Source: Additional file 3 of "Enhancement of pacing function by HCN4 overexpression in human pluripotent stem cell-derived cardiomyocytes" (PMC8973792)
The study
The authors insert the human HCN4 gene, which encodes a channel that carries a pacemaker current, into the AAVS1 locus of human induced pluripotent stem cells, turn the cells into cardiomyocytes, and test in culture whether this affects their pacing function. The inserted cassette (CAG promoter, HCN4, IRES, EGFP) also encodes EGFP as a reporter of the transgene.

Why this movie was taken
It is part of the description of the HCN4-overexpressing cardiomyocytes after long culture, on differentiation day 103. It is a single-panel phase-contrast view with no fluorescence, so EGFP cannot be seen here; a separate GFP movie of day 103 cells accompanies it (whether it is the same field is not stated). No drug treatment is mentioned. The frames show no clock, labels or scale bar, and the frame interval and scale are not stated for the movie.

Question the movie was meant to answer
What do the HCN4-overexpressing cells look like, and what, if anything, do they do during the clip, at this late stage of culture?

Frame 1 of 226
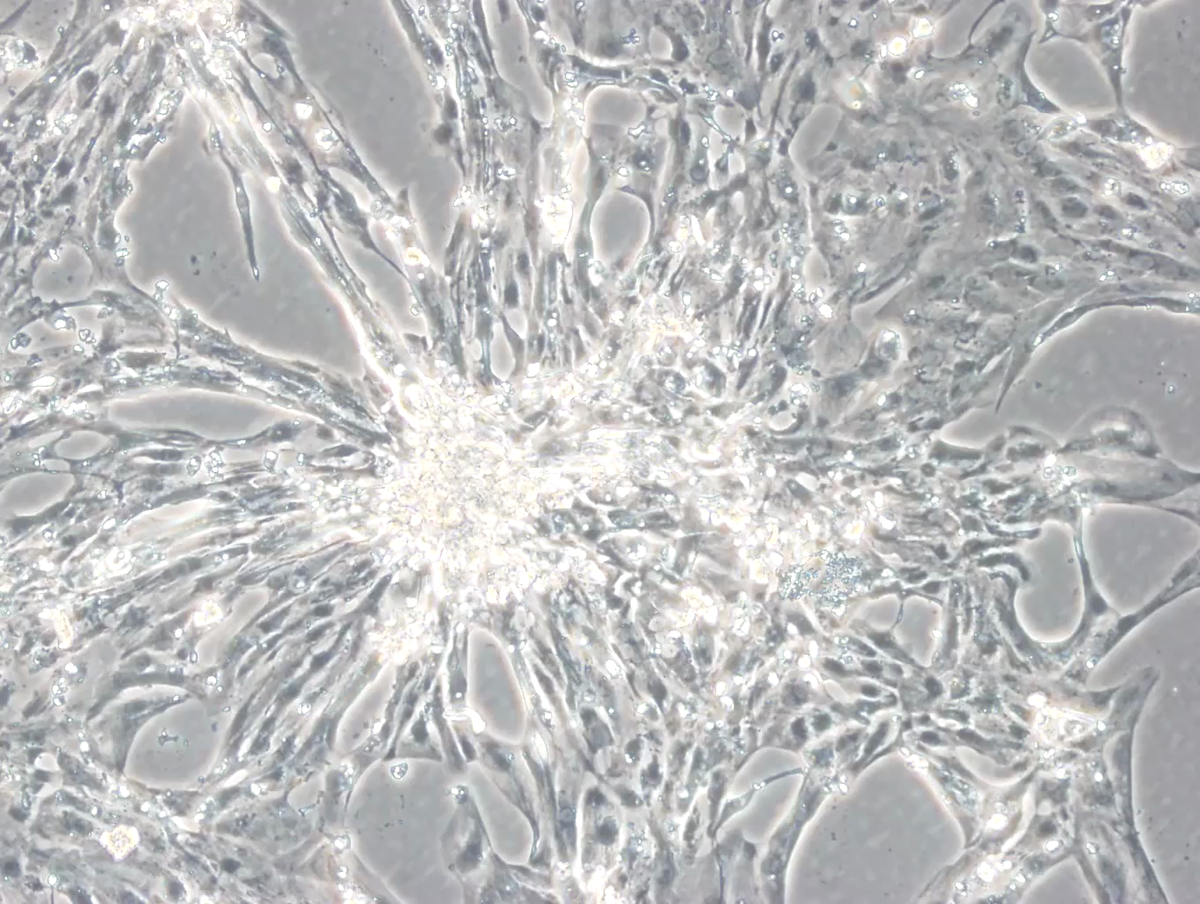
By day 103 these iPSC-derived cardiomyocytes have organised into a contracted-looking network: elongated cells and bundles converge on a thick, phase-bright central mound, and cell-free gaps with smooth, concave edges lie between the strands. That geometry suggests tissue under tension, with cells pulling on one another and on a few anchored sites, probably over weeks of contraction and remodelling. The mound is likely multilayered cells mixed with rounded or dying ones, since both scatter light; phase contrast cannot separate them, nor tell myocytes from any fibroblast-like cells among the spindle shapes.

In pacemaker cells, HCN4 channels open on hyperpolarisation and are sensitised by cAMP. They pass an inward, mainly sodium current that helps carry the membrane to threshold after each beat. Calcium entry then triggers sarcoplasmic release, myofilaments shorten, and gap junctions pass the excitation to neighbours. Here CAG-driven HCN4 from AAVS1 should add to that current, and the question is whether such old cells still beat unprompted.

A single frame shows architecture, not activity. If the network is excitable and coupled, the mound and its radiating strands should twitch together repeatedly; even so, beating alone would not prove that HCN4 drives it without control cells.

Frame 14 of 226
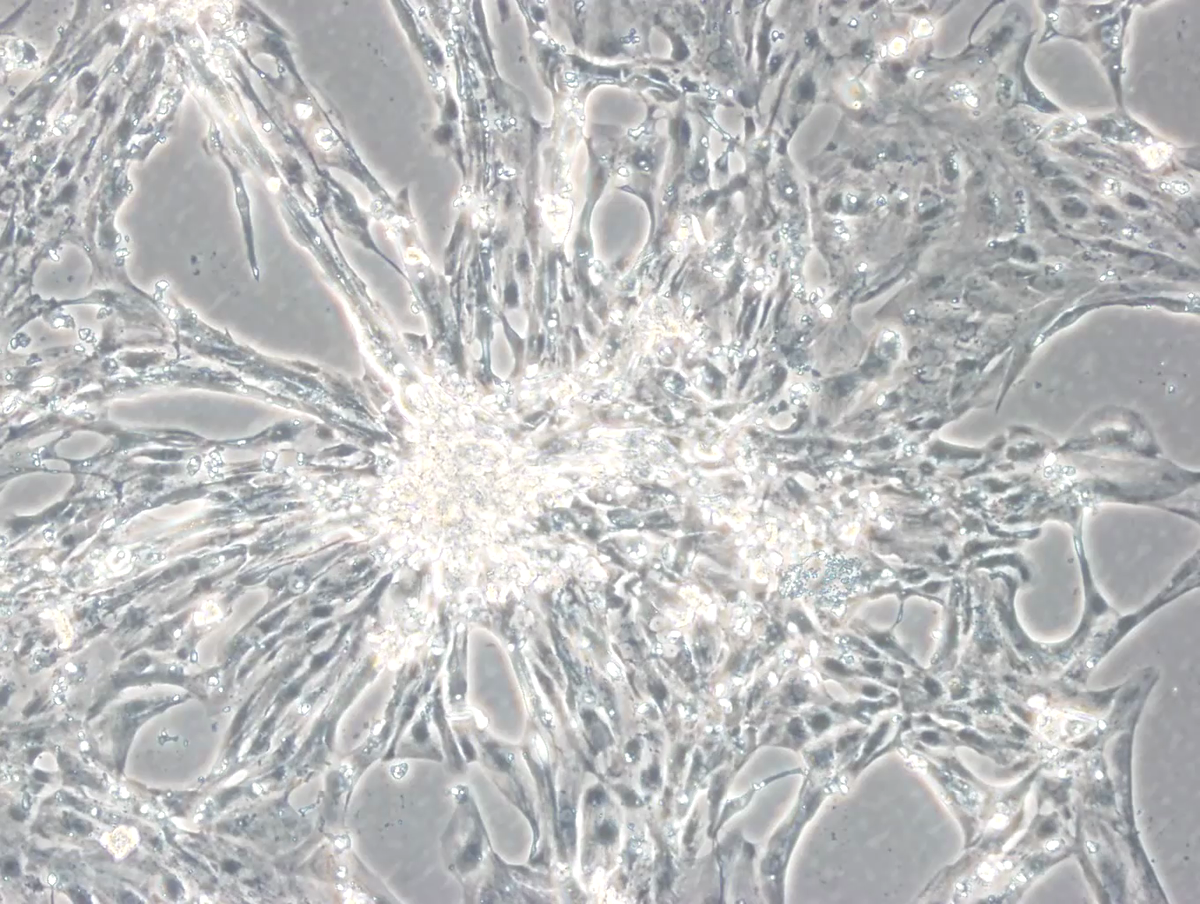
The network is moving together, most likely relaxing from a contraction that was under way when the clip began. Strands on the mound's left, the bundle at the upper left and the cell-dense knot at the lower right all slide outward, away from the mound, in two steps (just after frame 1 and at frame 14). The shifts are small, at most a few tenths of a percent of the field width, while specks in the cell-free gaps stay put, so the tissue is moving and not the stage.

Outward movement in many places at once fits myofilaments releasing as calcium is pumped back into the sarcoplasmic reticulum, with stretched neighbours and the matrix pulling the strands back to length. The gaps keep their overall shape because the strands are anchored at both ends. The picture is renewed only in steps several frames apart, so the speed of release cannot be read. HCN4 current would be expected to act after repolarisation, in the pause that follows.

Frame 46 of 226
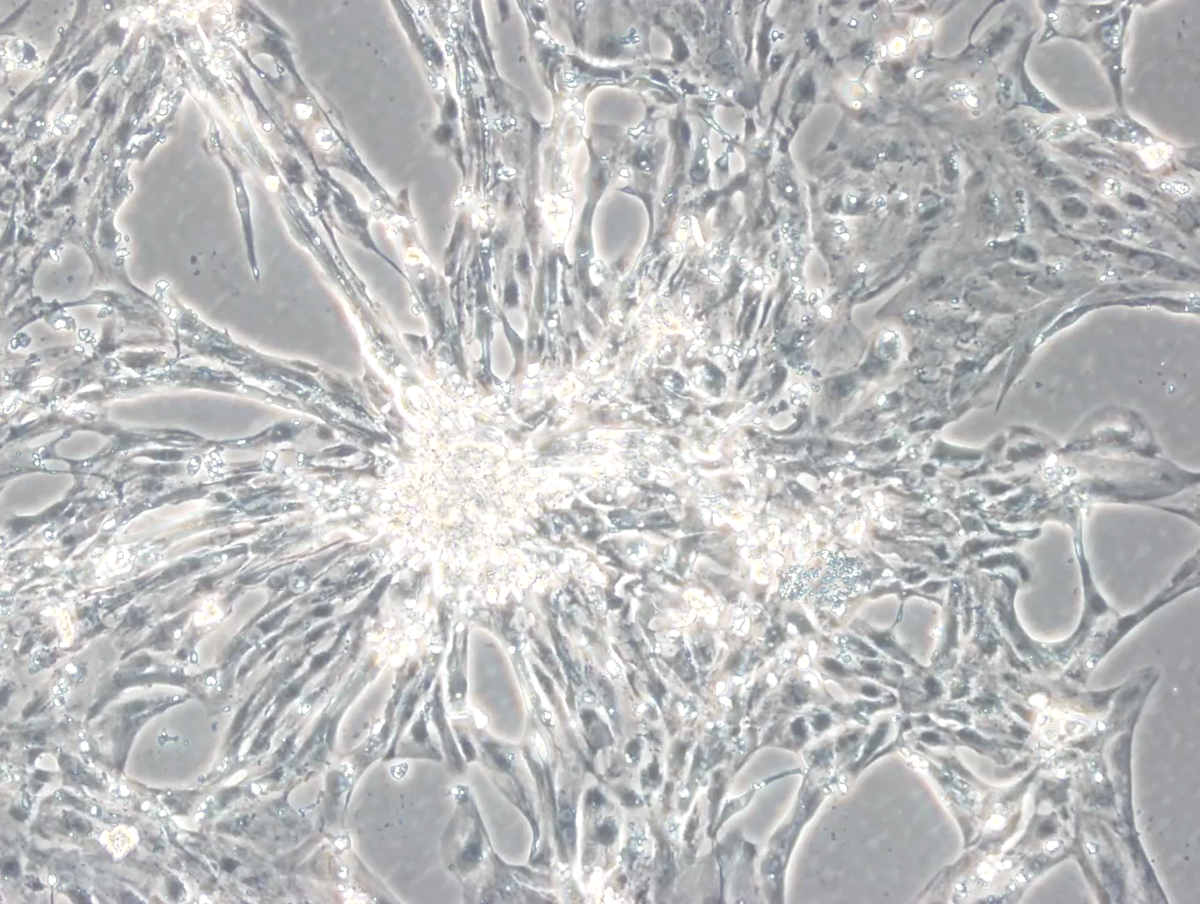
The myocytes finish relaxing, pause, and then contract. By about frame 20 the strands have settled, and through roughly frame 45 the network lies almost still. At frame 46 nearly all of it jumps within one renewal of the picture: the upper-left strand and the strands on the left are drawn toward the mound, the mound itself shifts, and a bundle on its right flank is pulled the other way, toward the far-right strand, which moves to meet it.

This is a beat starting from rest with no drug mentioned, so it appears spontaneous. The opposed pulls show several contracting groups shortening along their own axes, not one centre hauling everything inward. Near-simultaneous movement across the field implies that excitation travels between cells, presumably through gap junctions, followed by calcium release and shortening. During the preceding pause HCN4 current should help carry the pacemaking cells to threshold, along with sodium-calcium exchange and calcium currents. The movement alone cannot say which current set it off.

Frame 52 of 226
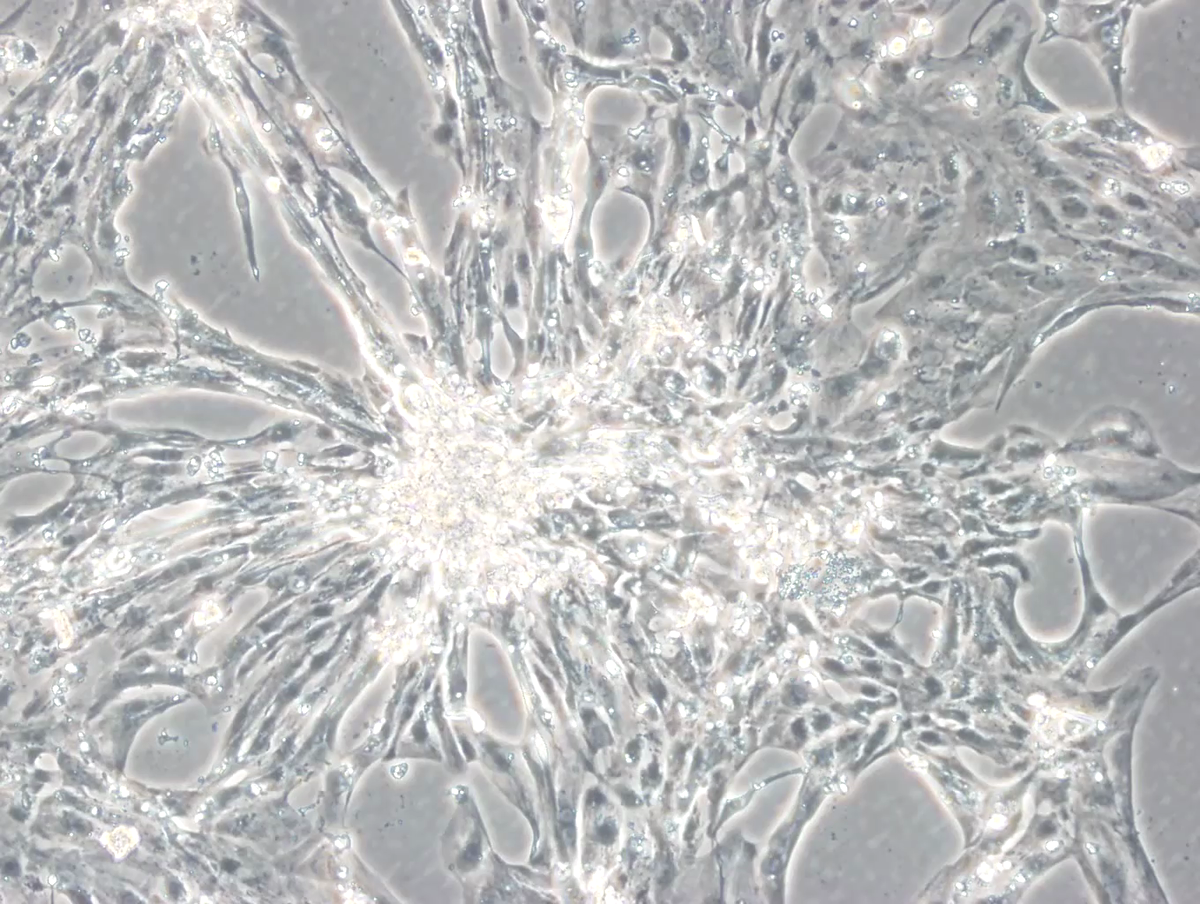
The network is held in contraction and begins to let go at different times in different places. From frame 46 to 51 its contracted shape does not change. At frame 52 the bundle on the mound's right flank gives back about a third of its pull and a patch at the far left swings back past its starting place. Meanwhile the strands left of the mound are drawn further in, and the tissue at the top right and the lower-right knot are pulled further too.

So the early pullers are already relaxing while others are still shortening. Slightly later activation, a longer action potential or slower calcium reuptake in some groups would give this, and so would differing loads, since a strand can lengthen only when the cells at its other end allow it. The tissue therefore beats as a coupled but not perfectly synchronous sheet. HCN4 has little part in this phase: its channels close with depolarisation and matter again after repolarisation.

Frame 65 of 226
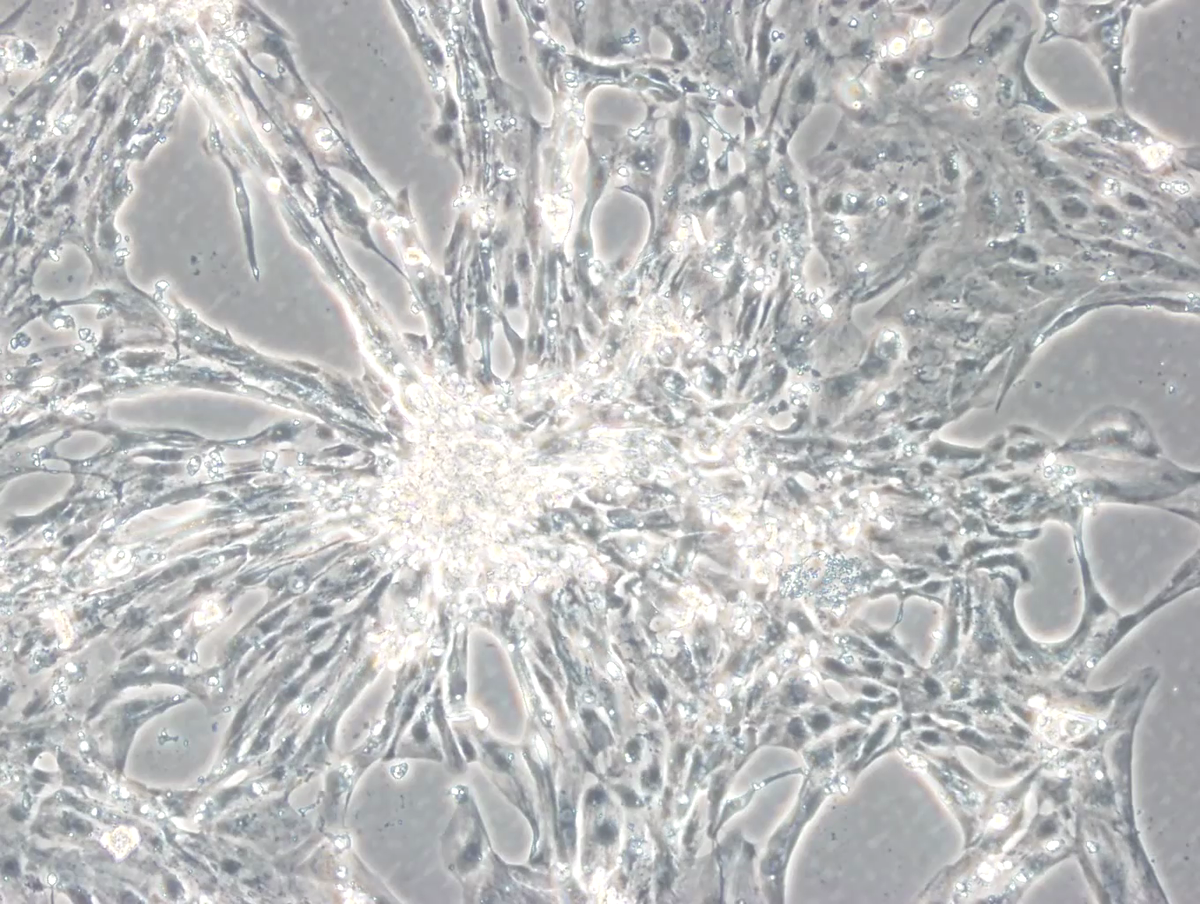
The beat is now relaxing across the whole network. The release is slow at first and then quicker: mean displacement is still about four-fifths of the peak at frame 59 and falls to about half at frame 65. The strands left of the mound stay pulled in at frame 59 and have nearly returned by frame 65, and the lower-right knot does the same.

The bundle on the mound's right flank behaves differently. It passes its resting place and is drawn a little to the opposite side, probably because it has relaxed while its neighbours are still short and now stretch it. The mound's core shows a similar overshoot. That tug between early and late relaxers is what mechanically linked myocytes would do. Relaxation depends on calcium being cleared, mainly by the sarcoplasmic reticulum pump and sodium-calcium exchange. As cells repolarise, HCN4 channels should begin to open again, though phase contrast reports only the mechanical side.

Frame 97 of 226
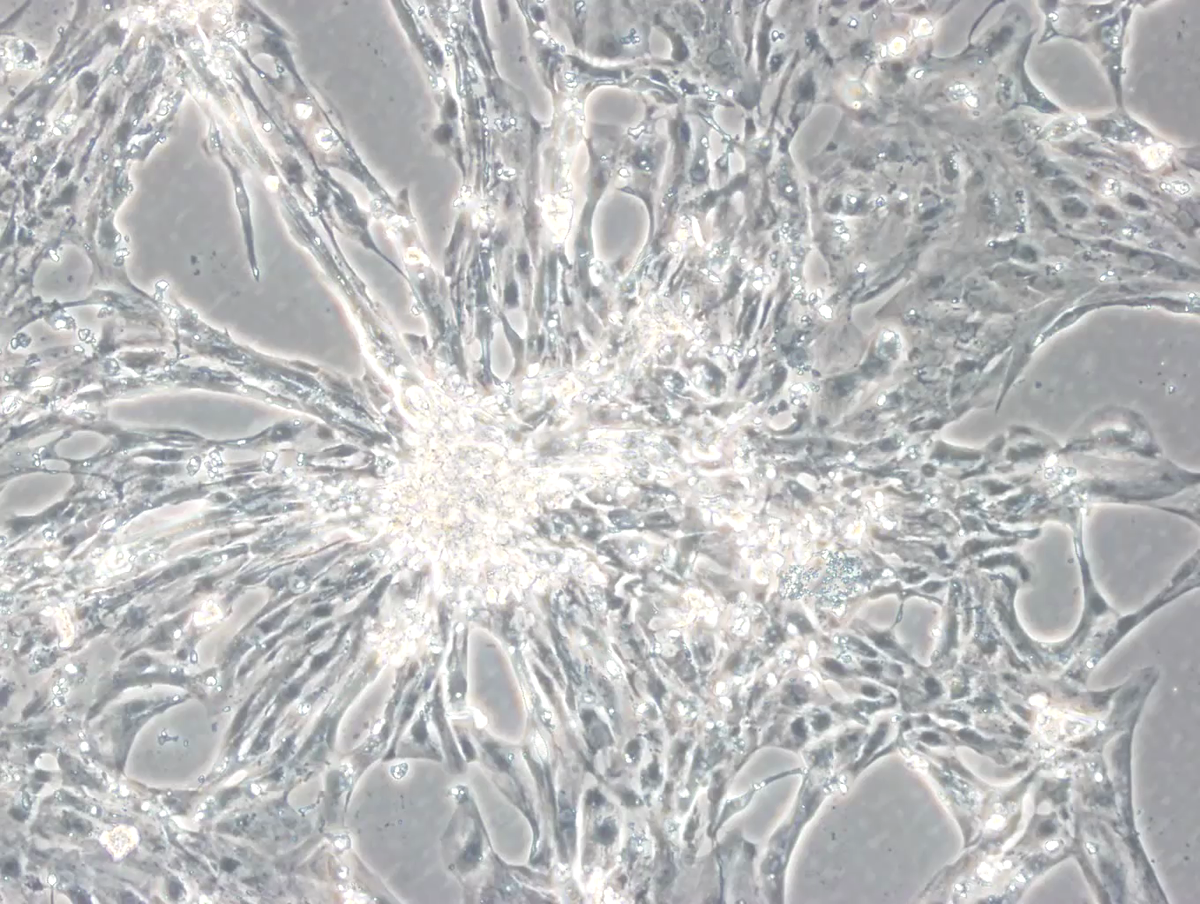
The network completes relaxation, rests, and beats again. The strands are back in place by about frame 72 and stay almost still for some 20 frames. Slight movement on the mound's right side appears from about frame 91, and at frame 97 the full contraction returns, with the same pattern as before: the upper-left and left strands drawn in, the right-flank bundle pulled outward, and the mound shifted as a whole.

The new contraction begins about 51 frames after the last one, and each group moves in its earlier direction by nearly the same amount. Repetition of that kind marks a regular pacemaker driving the same coupled network. The motion takes up roughly half of each cycle and the pause the other half. In that pause, HCN4 current would be expected to add to slow diastolic depolarisation, together with sodium-calcium exchange. A steady interval fits that cycle but does not identify HCN4 as its source, because hiPSC-derived cardiomyocytes often beat spontaneously without any added channel (PMC10751953).

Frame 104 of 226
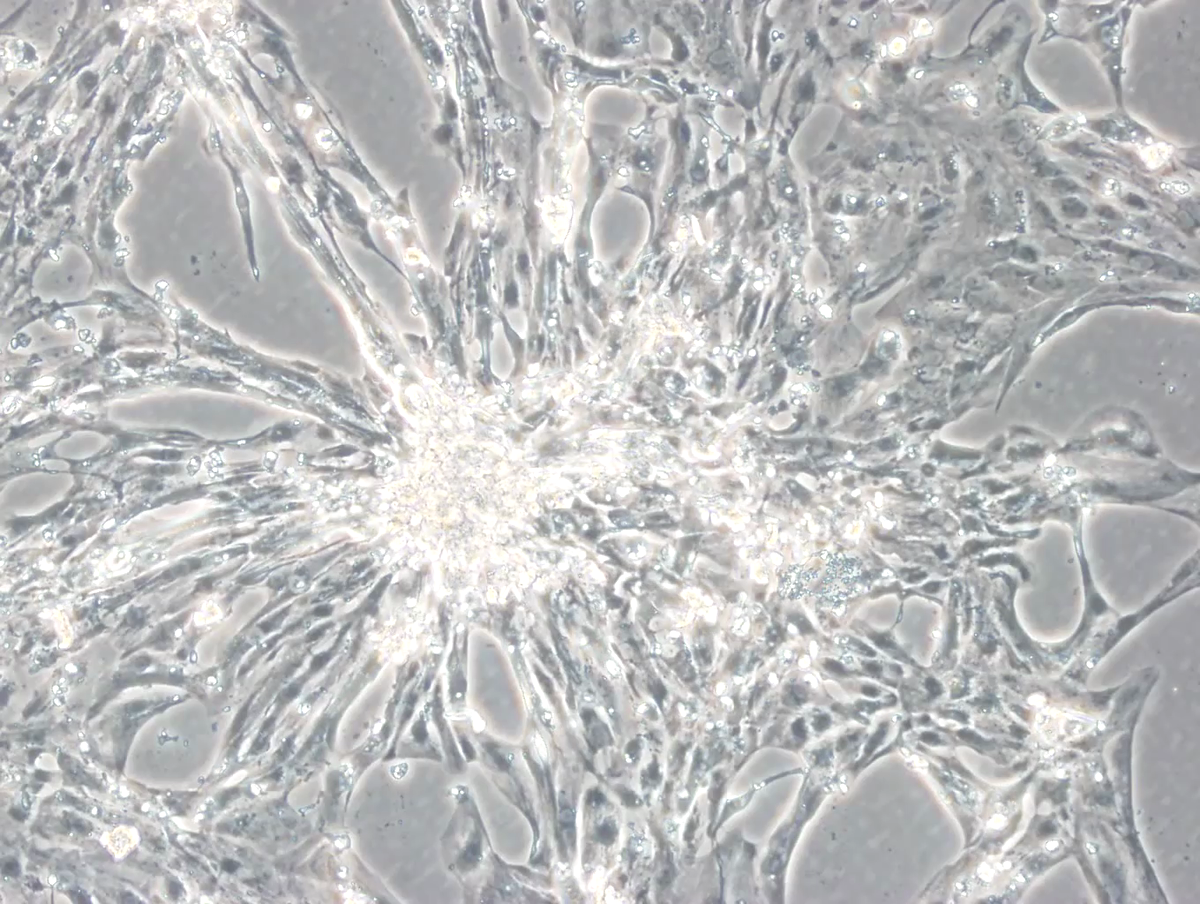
The network holds its second full contraction and starts to release it. From frame 97 to 103 the contracted shape is steady. At frame 104 the right-flank bundle and the far-left patch ease back, while the left strands and the tissue at the top right are pulled further.

The same groups lead and lag as in the previous beat, so their order probably comes from fixed properties of the tissue, such as its coupling, action-potential duration and load, and not from chance firing. One area stands apart: the flat sheet at the upper right shifts well under half as much as the network average. It may be rich in non-myocytes, poorly coupled, or simply held flat against the dish. A passive region of that kind would draw current from neighbouring myocytes and load them mechanically, yet here the beat is not stopped. Once cells repolarise, HCN4 channels can reopen and begin the next diastolic depolarisation.

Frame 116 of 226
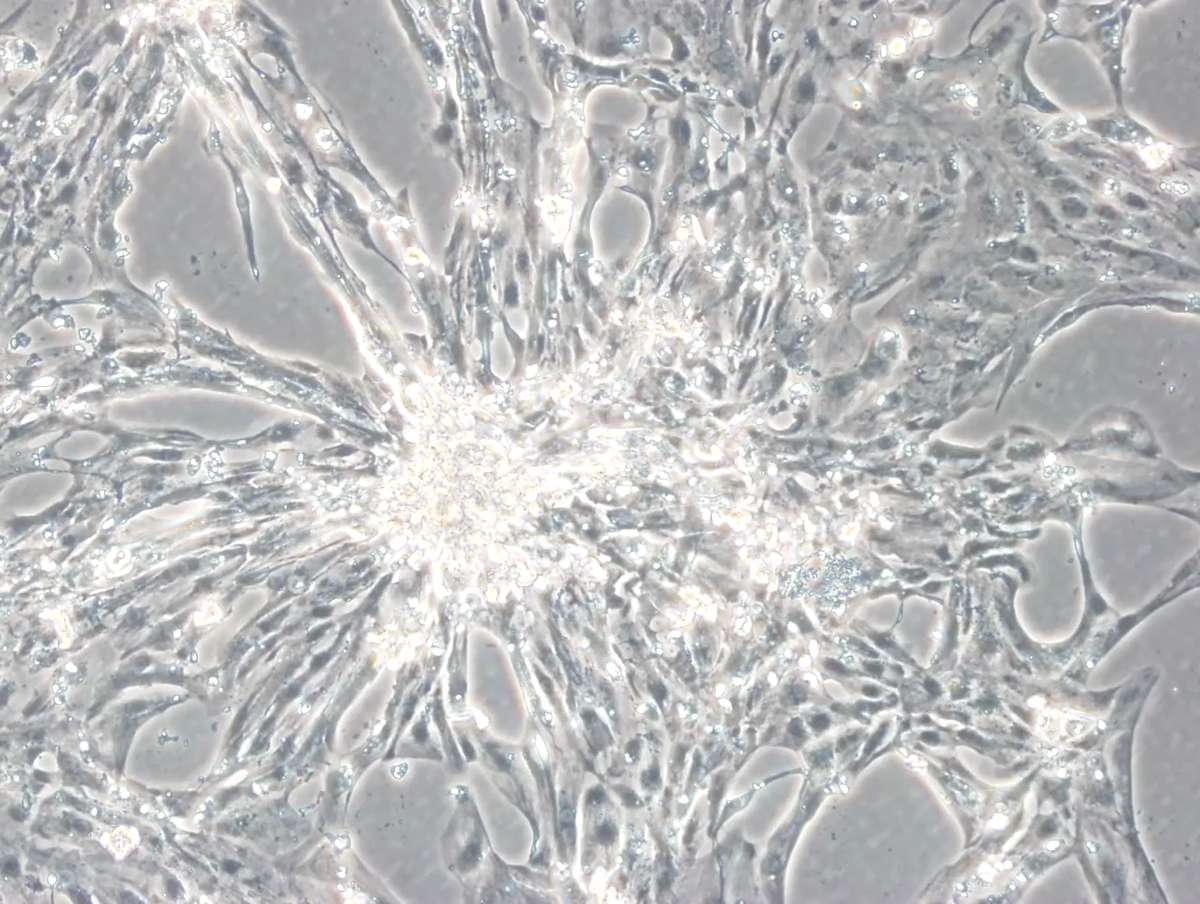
The second full beat relaxes through the same stages as the first. At frame 110 the left strands are still drawn toward the mound, and by frame 116 most have returned. The right-flank bundle again overshoots its resting place before its neighbours have let go, and the granular patch beside the mound rides with the tissue, shifted slightly toward the mound and then back.

The movement is thus spread over the network and is not confined to the mound's flank. Since the granular patch moves with the cells, it is attached to or embedded in them, but its own motion says nothing about whether it contracts. Repeated return to one resting shape shows that active shortening works against an elastic framework of cells, matrix and adhesions. That framework restores the strands' length once calcium falls and cross-bridges detach, ready for the diastolic pause in which HCN4 current should rise.

